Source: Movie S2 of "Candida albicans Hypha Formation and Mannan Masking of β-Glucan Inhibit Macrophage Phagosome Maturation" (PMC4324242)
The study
The authors use live-cell imaging of mouse macrophages taking up C. albicans to test how fungal viability, shape and cell wall composition affect what happens to the phagosome after engulfment.

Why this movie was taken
It is the heat-killed condition, paired with a movie of live yeast. Thioglycolate-elicited peritoneal macrophages from mice were combined with wild-type C. albicans (strain CAI4) killed at 65°C for 30 min; the standard assay uses 3 yeast per macrophage. Red is LysoTracker Red, a dye retained in acidic compartments. Green is the yeast, presumably FITC-labelled before the assay (the caption does not say). Panels are unlabelled: top left, transmitted light (DIC); top middle, red; top right, green; bottom left, merge; the rest is blank grey. Images were taken at 1-min intervals; the movie covers 90 min. Many of the file's frames are repeats. No clock or scale bar is visible.

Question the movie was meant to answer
After a macrophage engulfs a heat-killed yeast, does LysoTracker signal appear at that phagosome, how soon, and where relative to the yeast?

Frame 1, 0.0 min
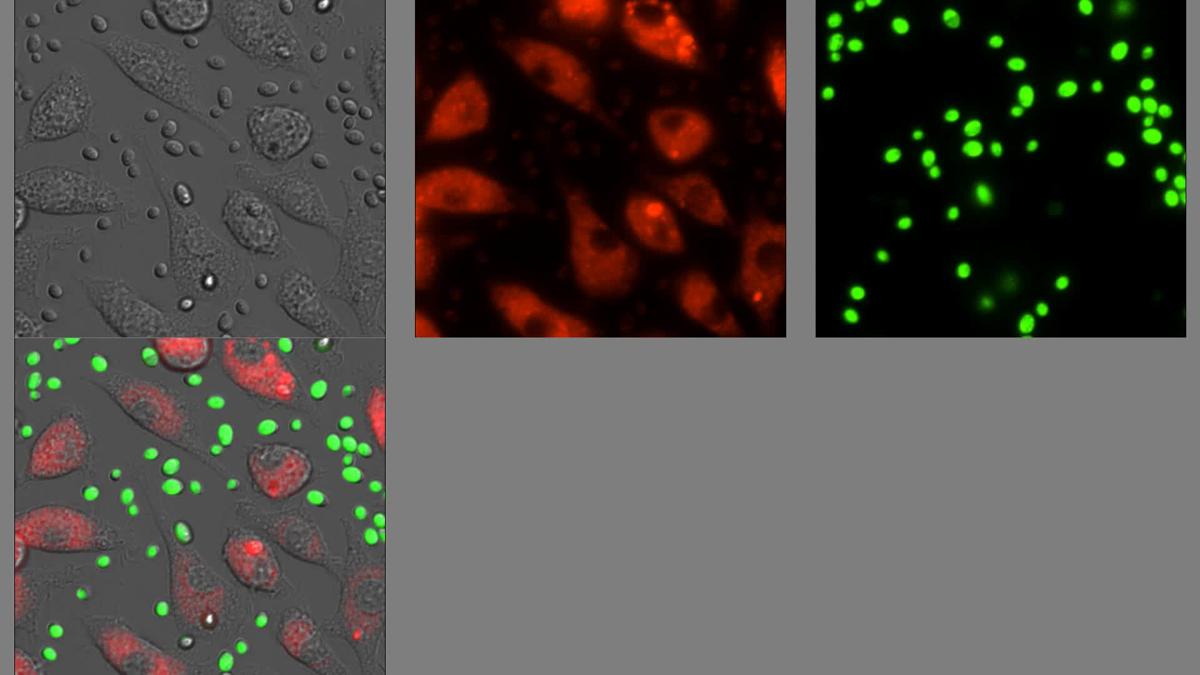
Mouse peritoneal macrophages are about to take up heat-killed *C. albicans*. Normally, receptors such as dectin-1 bind fungal wall sugars, actin drives the membrane around the particle, and the sealed phagosome acidifies through V-ATPase proton pumping and fusion with lysosomes. Heat killing can expose more β-glucan, and the dead yeast cannot grow hyphae or actively resist maturation, so this condition tests how the macrophage handles a passive but recognisable particle. LysoTracker, trapped in acidic compartments, should report when and where a phagosome acidifies.

At the start, nearly all the yeast are still outside, lying as separate ovoid cells between spread, granular macrophages. A few touch or overlie a macrophage, and some of these are out of focus, so they probably rest on the cell surface. LysoTracker fills the macrophage cytoplasm fairly diffusely, probably from many small, unresolved endosomes and lysosomes, and leaves the nucleus darker. Three macrophages have probably engulfed a yeast already: beside the nucleus of a rounded cell, low in the cell at the right edge, and in the upper-right cell, a bright LysoTracker body coincides with faint yeast label. Other equally bright LysoTracker granules in the upper-right cell carry almost no yeast signal, so bleed-through does not explain it; a label dimmed by acid, if it is FITC, would. Free yeast also look faintly visible in the LysoTracker channel, so only a clear rise above that baseline should count as acidification.

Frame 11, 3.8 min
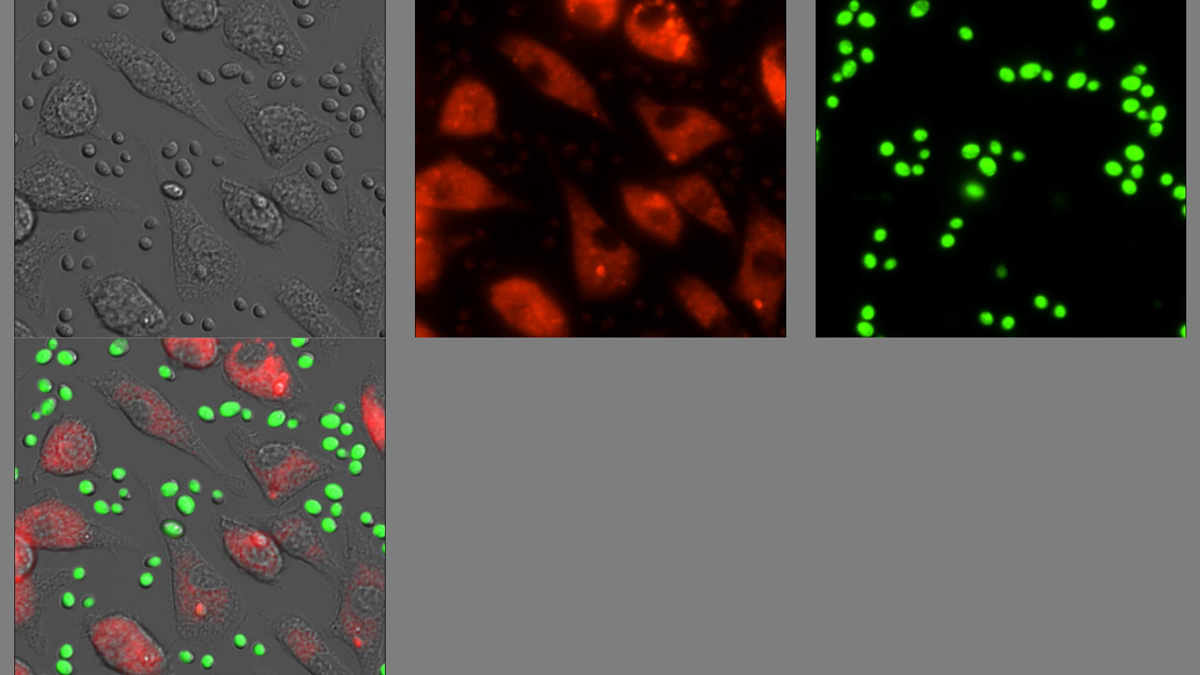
One macrophage has now taken in a heat-killed yeast and acidified the phagosome. At the start this yeast was an out-of-focus particle over the tapered macrophage in the lower centre, probably on its upper surface. It came into focus within the granular cytoplasm by about 3.0 min, already dimmer than free yeast and with little local LysoTracker signal. By 3.8 min a compact LysoTracker spot coincides with it. Bleed-through is unlikely, since free yeast have stronger label but far less LysoTracker signal. The dim label fits acid quenching if it is FITC. V-ATPase pumping, helped by lysosome fusion, probably drives this rise within about a minute, although the moment of sealing is not visible. The signal overlaps the yeast, and a rim cannot be resolved from dye within it.

Another yeast stays at this macrophage's tapered tip, probably tethered, while loose yeast drift and remain unacidified. The rounded macrophage above has spread into an angular shape, probably through actin-driven protrusion.

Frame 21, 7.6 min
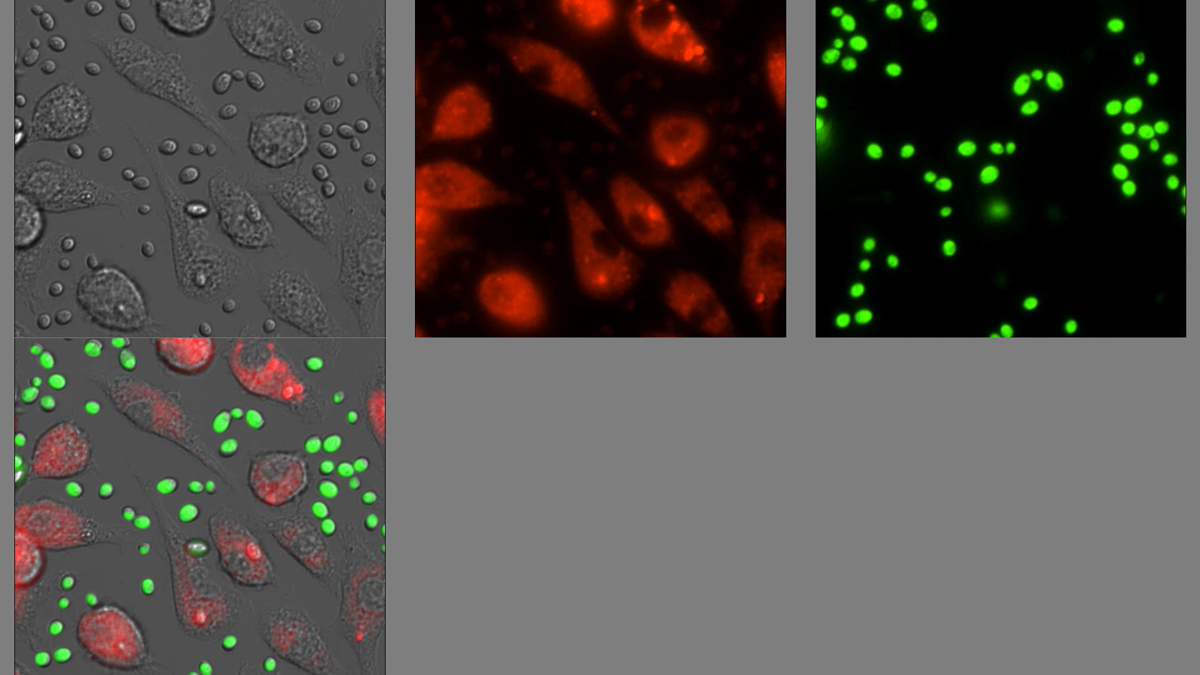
The newly made phagosome stays acidic as its yeast loses its label. In the tapered macrophage, the yeast fades most between 3.8 and 5.7 min and is barely detectable by 7.6 min, while a compact LysoTracker spot persists there. Free yeast stay bright, so general photobleaching is unlikely. If the label is FITC, continued proton pumping into the sealed compartment probably quenches it, although a slight focus shift could contribute. The yeast now resembles the faint one beside the neighbouring macrophage's nucleus, supporting the idea that it too was engulfed early.

The yeast tethered at the tapered macrophage's tip shifts toward its cell body, mostly between 6.4 and 7.6 min. It remains bright, out of focus and without LysoTracker, so it is probably still on the surface. Actin-driven pulling could move it, but so could drift. The angular macrophage above retracts its corners and rounds up, probably through actomyosin contraction, without a clear new uptake.

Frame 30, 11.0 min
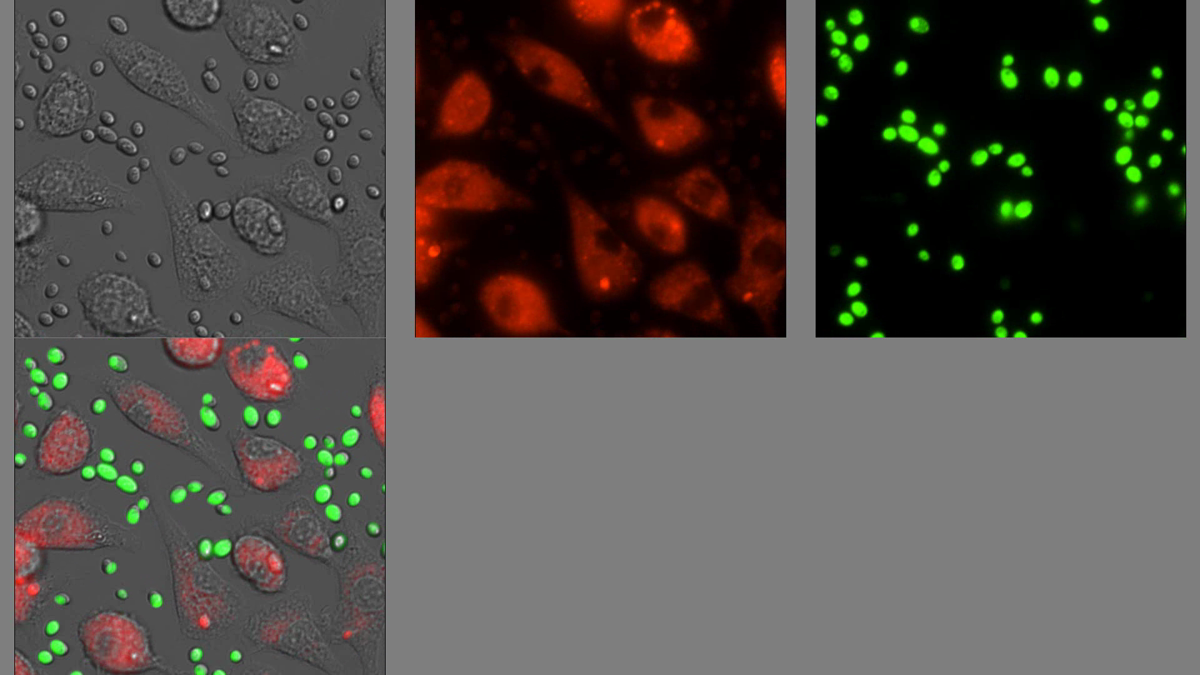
A second macrophage, at the edge of the field below the rounded cell, has now taken up a heat-killed yeast and acidified it. The yeast is bright at 8.7 min; at 9.1 min it lies within this cell, already dimmer, with a weak C-shaped patch of LysoTracker along one side. The patch is strong by 10.2 min and covers the whole yeast by 11.0 min, as the label falls to about a quarter of its free-yeast level. Loose yeast beside it keep their label, so acid quenching (if it is FITC) is more likely than bleaching. The one-sided start suggests that acid collects first in a pocket between the phagosome membrane and the yeast, or where lysosomes fuse. As with the first yeast, acidification follows uptake within a couple of minutes, although sealing itself is not visible.

The first phagosome stays acidic, with its yeast barely detectable. The tethered yeast now lies beside another yeast, between the tapered macrophage and its neighbour; both remain bright without LysoTracker, so contact alone does not bring acidification. That neighbour rounds up, carrying its acidic compartment with it, while the angular macrophage spreads again. Its earlier rounding was therefore reversible, consistent with actin-driven probing.

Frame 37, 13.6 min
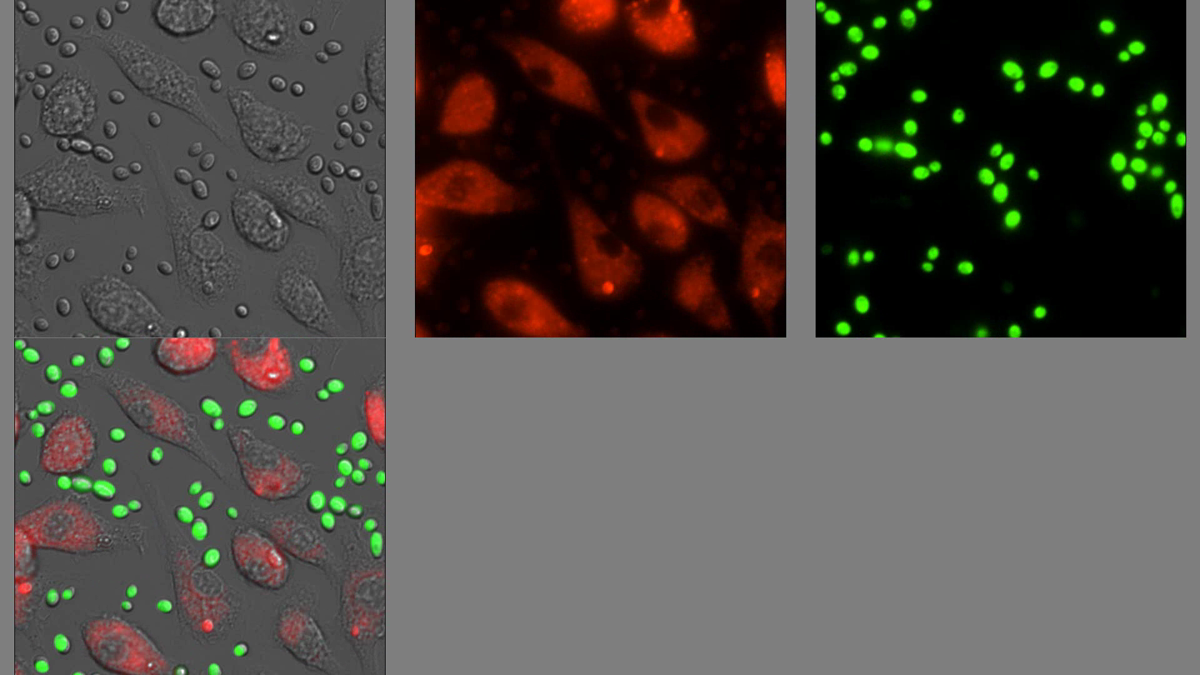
The two acidified phagosomes stay acidic, and no new one clearly appears, so uptake remains sparse even though many yeast lie within reach. Compact LysoTracker spots persist in the tapered macrophage and in the cell at the field edge, moving only slightly, while their yeast remain barely detectable. Continued proton pumping probably holds this low pH.

Surface contact proves reversible: the pair of yeast between the tapered macrophage and its rounded neighbour separates by 12.1 min, leaving one bright yeast near the neighbour without LysoTracker. Weak or sparse receptor engagement could explain this, as could stage or fluid movement.

Other macrophages are changing shape, probably through actin-driven protrusion and actomyosin contraction. The lower-left cell elongates toward an out-of-focus yeast, and the spread cell at lower right draws in its margins. Below the rounded upper-left macrophage, a row of yeast now lies against its edge and the middle one blurs by 13.6 min. It may be lifting onto the cell, but it has no LysoTracker, so engulfment is unproven.

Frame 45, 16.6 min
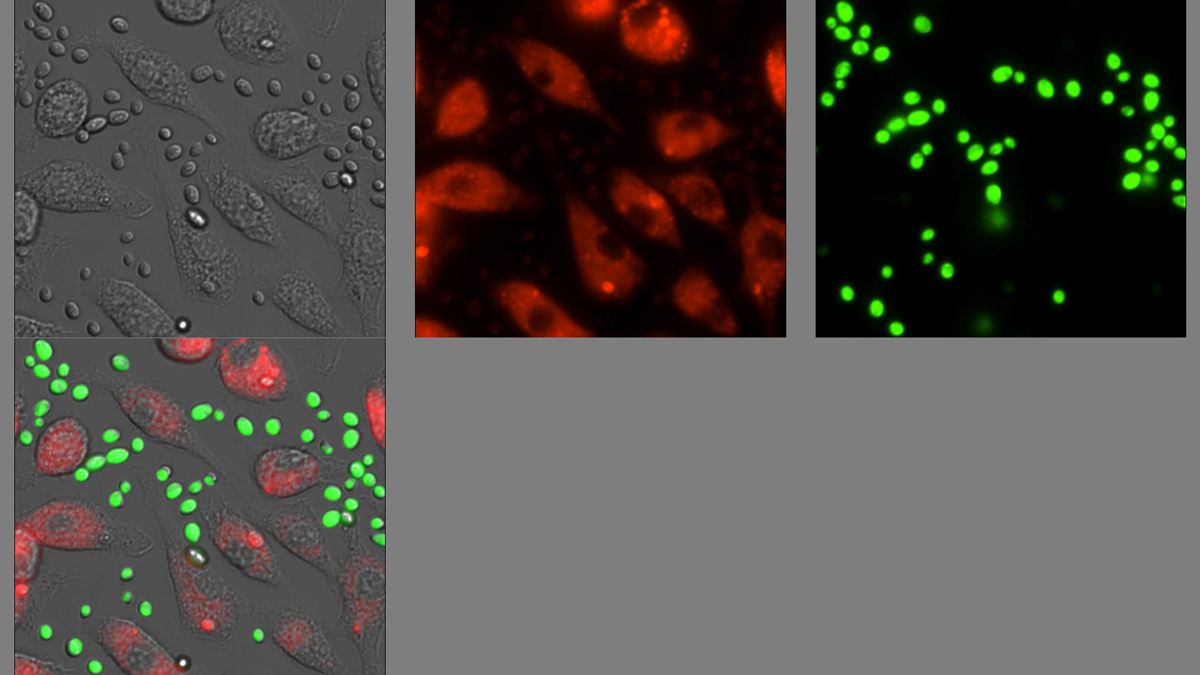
No new phagosome clearly acidifies, but the tapered macrophage has probably captured another yeast on its upper surface. The yeast near its neighbour at 13.6 min moves to the macrophage's narrow end, blurs by 14.7 min, and by 16.6 min is a diffuse glow in its own channel but strongly refractile in transmitted light. No LysoTracker spot forms there. This dimming therefore looks like a yeast lifted above the focal plane, not acid quenching. Dectin-1 binding and actin-driven membrane movement could hold and lift it, though drift could contribute.

The yeast below the upper-left macrophage that had blurred is sharp and bright again by 15.5 min, so its apparent lifting did not lead to uptake.

The two acidified phagosomes keep their LysoTracker spots. The tapered cell's neighbour elongates again, carrying its acidic compartment beside the nucleus, while the pear-shaped macrophage above rounds up. Such reversible shape changes probably reflect actin protrusion and actomyosin contraction.

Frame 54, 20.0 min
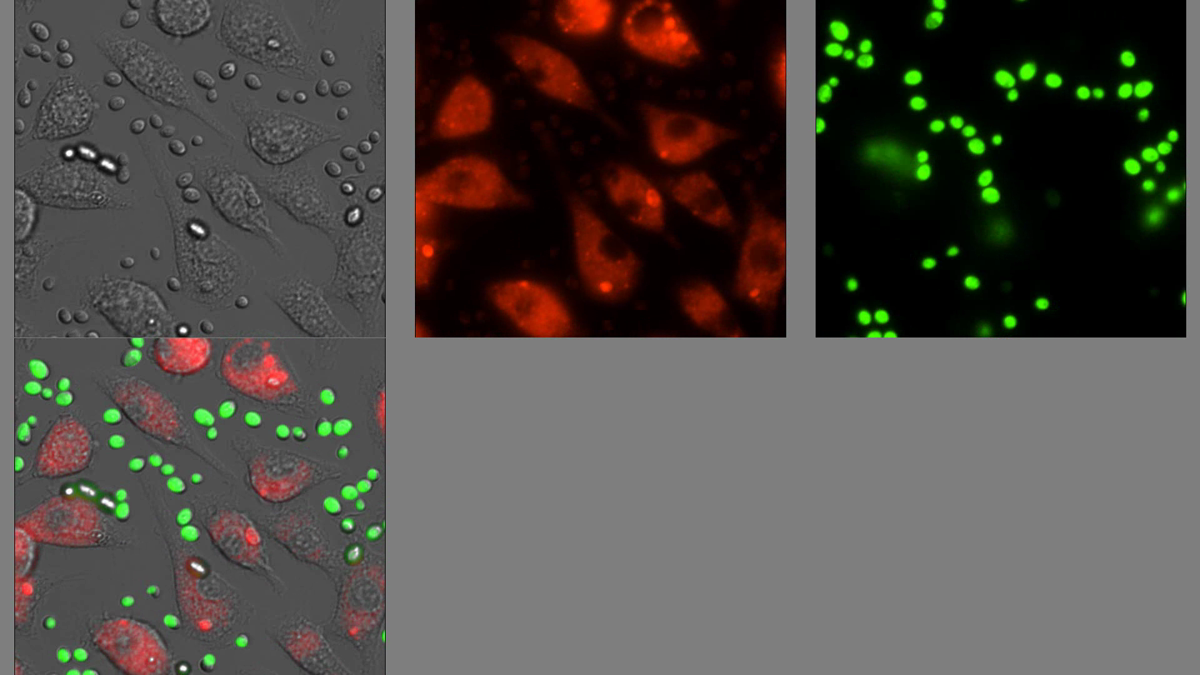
The left-hand spread macrophage has probably captured a clump of three yeast on its upper surface. The clump had lain against the rounded cell above and stays sharp until 18.9 min. It then swings toward the spread cell and blurs from one end by 19.7 min. By 20.0 min it lies along that cell's margin, a diffuse glow in the yeast channel and strongly refractile in transmitted light. Its members move together, so they are probably stuck to one another. Receptor binding and actin-driven membrane movement could lift them, although fluid motion could help. No LysoTracker spot forms there, so the fading again suggests loss of focus rather than acid quenching.

The tapered macrophage's second yeast has stayed high and unacidified for over 5 min, much longer than the first took to acidify after coming into focus. Capture and engulfment therefore seem to be separate steps. Near the right-edge macrophage, other yeast also blur without a clear LysoTracker rise, while both acidified phagosomes keep their compact spots.

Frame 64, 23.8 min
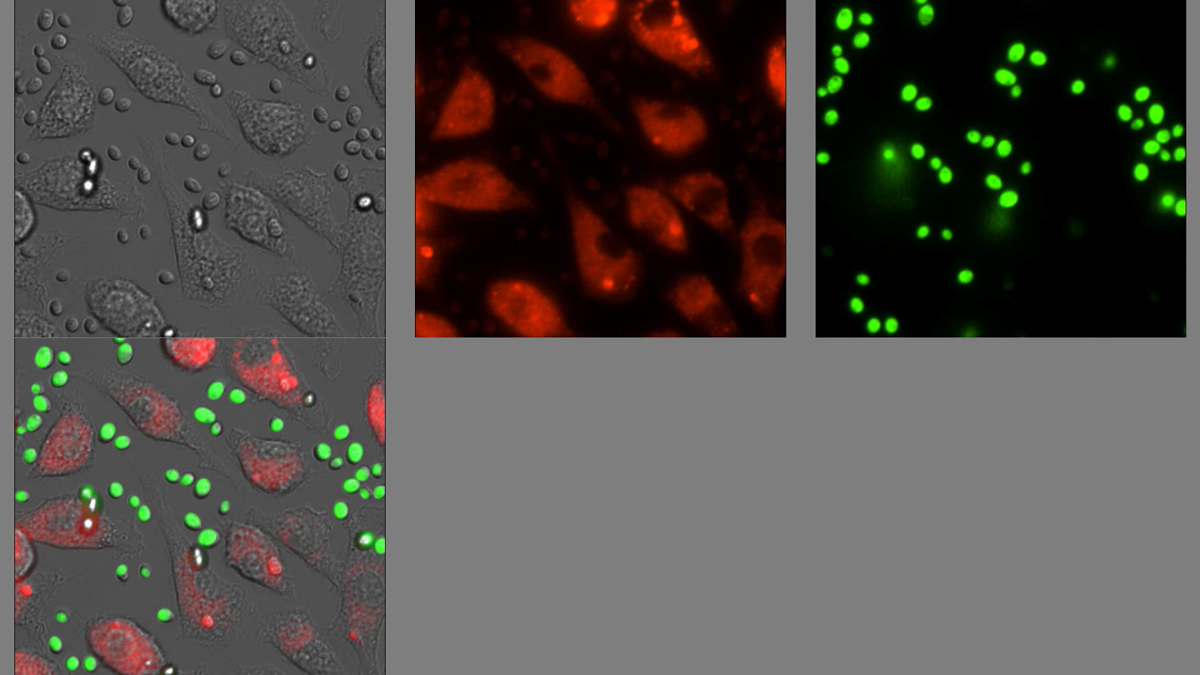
The left-hand spread macrophage still holds its three-yeast clump without visibly acidifying it, so these yeast are probably surface-bound rather than inside a mature phagosome. The clump stays roughly along the cell margin until 23.1 min, then swings across the cell body by 23.8 min. Its outer member comes into focus while the others remain diffuse and refractile, which suggests a tilted chain with its inner members resting high on the cell. Actin-driven membrane movement could pull it inward, but loose yeast also shift, so fluid motion could pivot it about a single attachment.

The tapered macrophage's second yeast also turns in place, still high and without a LysoTracker spot about 9 min after capture. This strengthens the separation between capture and acidification. By contrast, a blurred yeast near the right-edge macrophage is sharp and bright by 21.9 min, so its blurring was not engulfment.

Both acidified phagosomes persist. The tapered cell's neighbour rounds up again, and its acidic compartment shifts with it.

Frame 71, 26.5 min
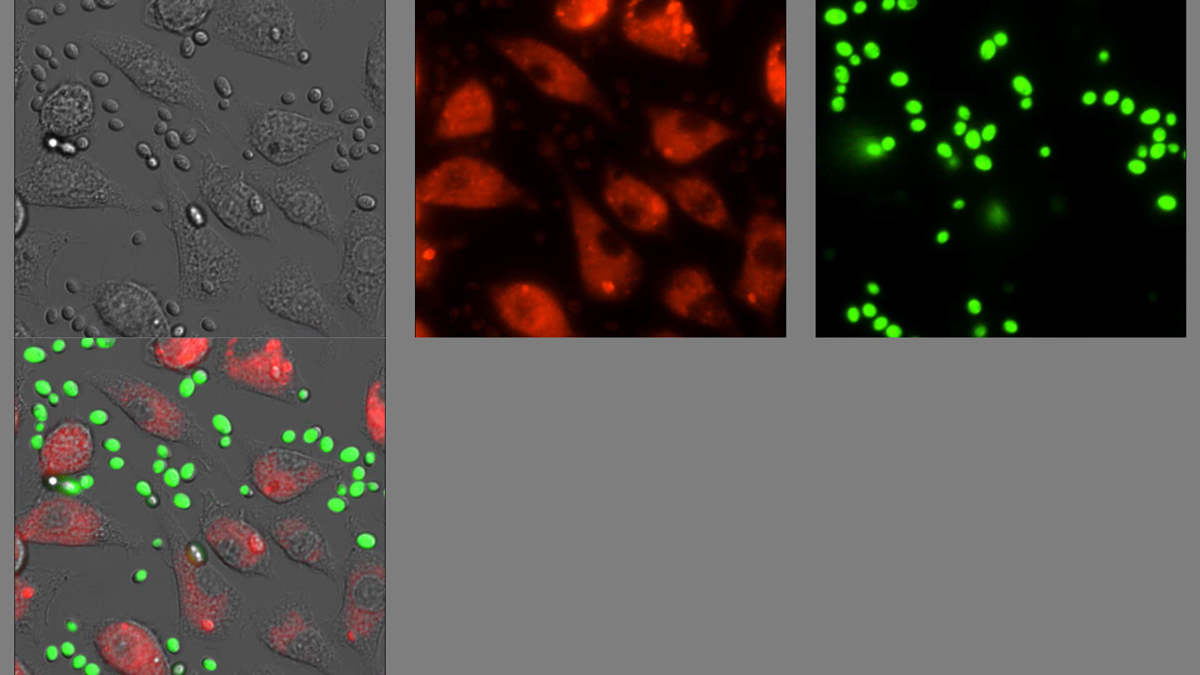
The three-yeast clump is still outside the macrophages, and its hold on the left-hand spread cell was loose. By 24.6 min it has swung off that cell into the gap below the upper-left macrophage, which rounds up over the same interval. Two members are sharp and fully bright by 25.7 min, and one end is high and refractile again by 26.5 min. This recovery confirms that the earlier fading was loss of focus, not acid quenching. The clump now lies against the rounded macrophage, so my earlier assignment of capture to the spread cell is uncertain; either cell, or both, may tether it. Actomyosin contraction in the rounding cell could pull it, though fluid motion could also pivot it.

The tapered macrophage's second yeast stays high without a LysoTracker spot, about 12 min after capture. The blurred yeast at the right edge becomes sharp again, so it too was not engulfed. Both acidified phagosomes persist and no new one clearly forms, so getting yeast inside, rather than acidifying them afterward, appears to be the limiting step here.

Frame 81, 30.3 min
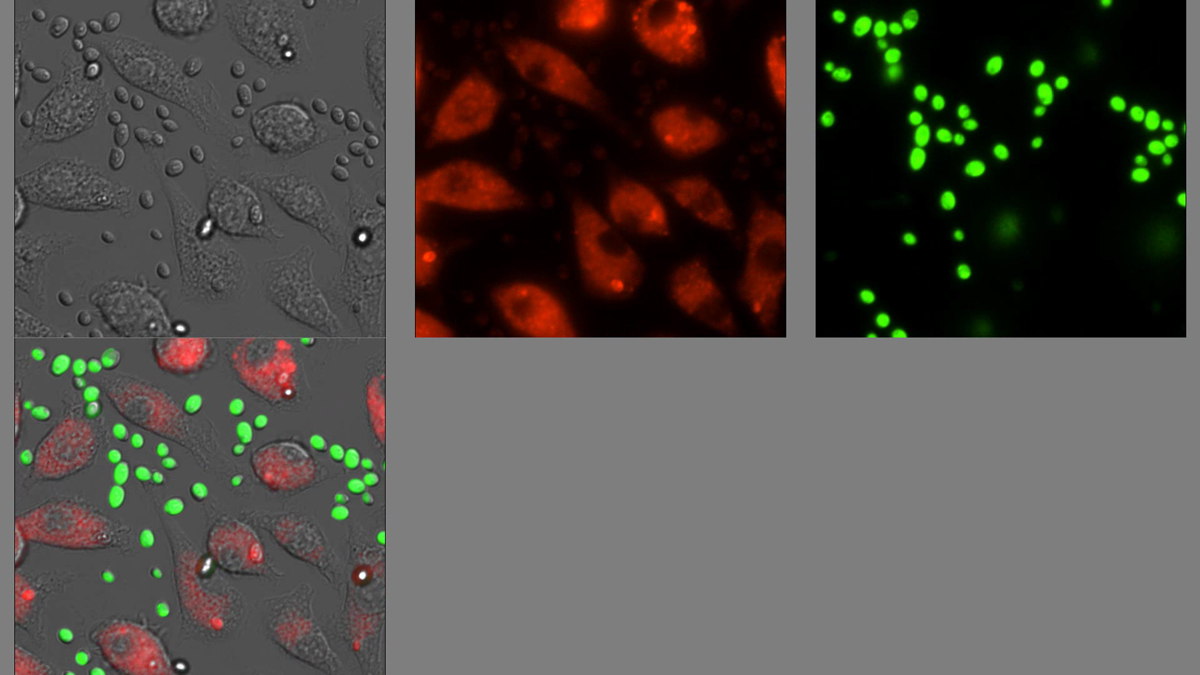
Heat-killed yeast are still being caught on macrophage surfaces more readily than they are internalised. The yeast beside the right-edge macrophage is sharp at 26.5 min, blurs from 27.2 min, and by 30.3 min has shifted over the cell as a faint glow, strongly refractile in transmitted light. At the upper right, another yeast at a macrophage's trailing end undergoes a similar change as that cell draws in. Neither gains a distinct LysoTracker spot, so both are probably riding high on the surface. Receptor binding and actomyosin retraction could draw them inward, although fluid motion could contribute.

The three-yeast clump instead comes away from the upper-left macrophage by about 28.4 min as that cell spreads again; its yeast stay bright, so the tether failed before uptake.

The tapered macrophage's second yeast, now at the border with its neighbour, remains high and unacidified about 15 min after capture. Both established phagosomes keep their LysoTracker spots, consistent with sustained proton pumping, and no new one clearly appears.

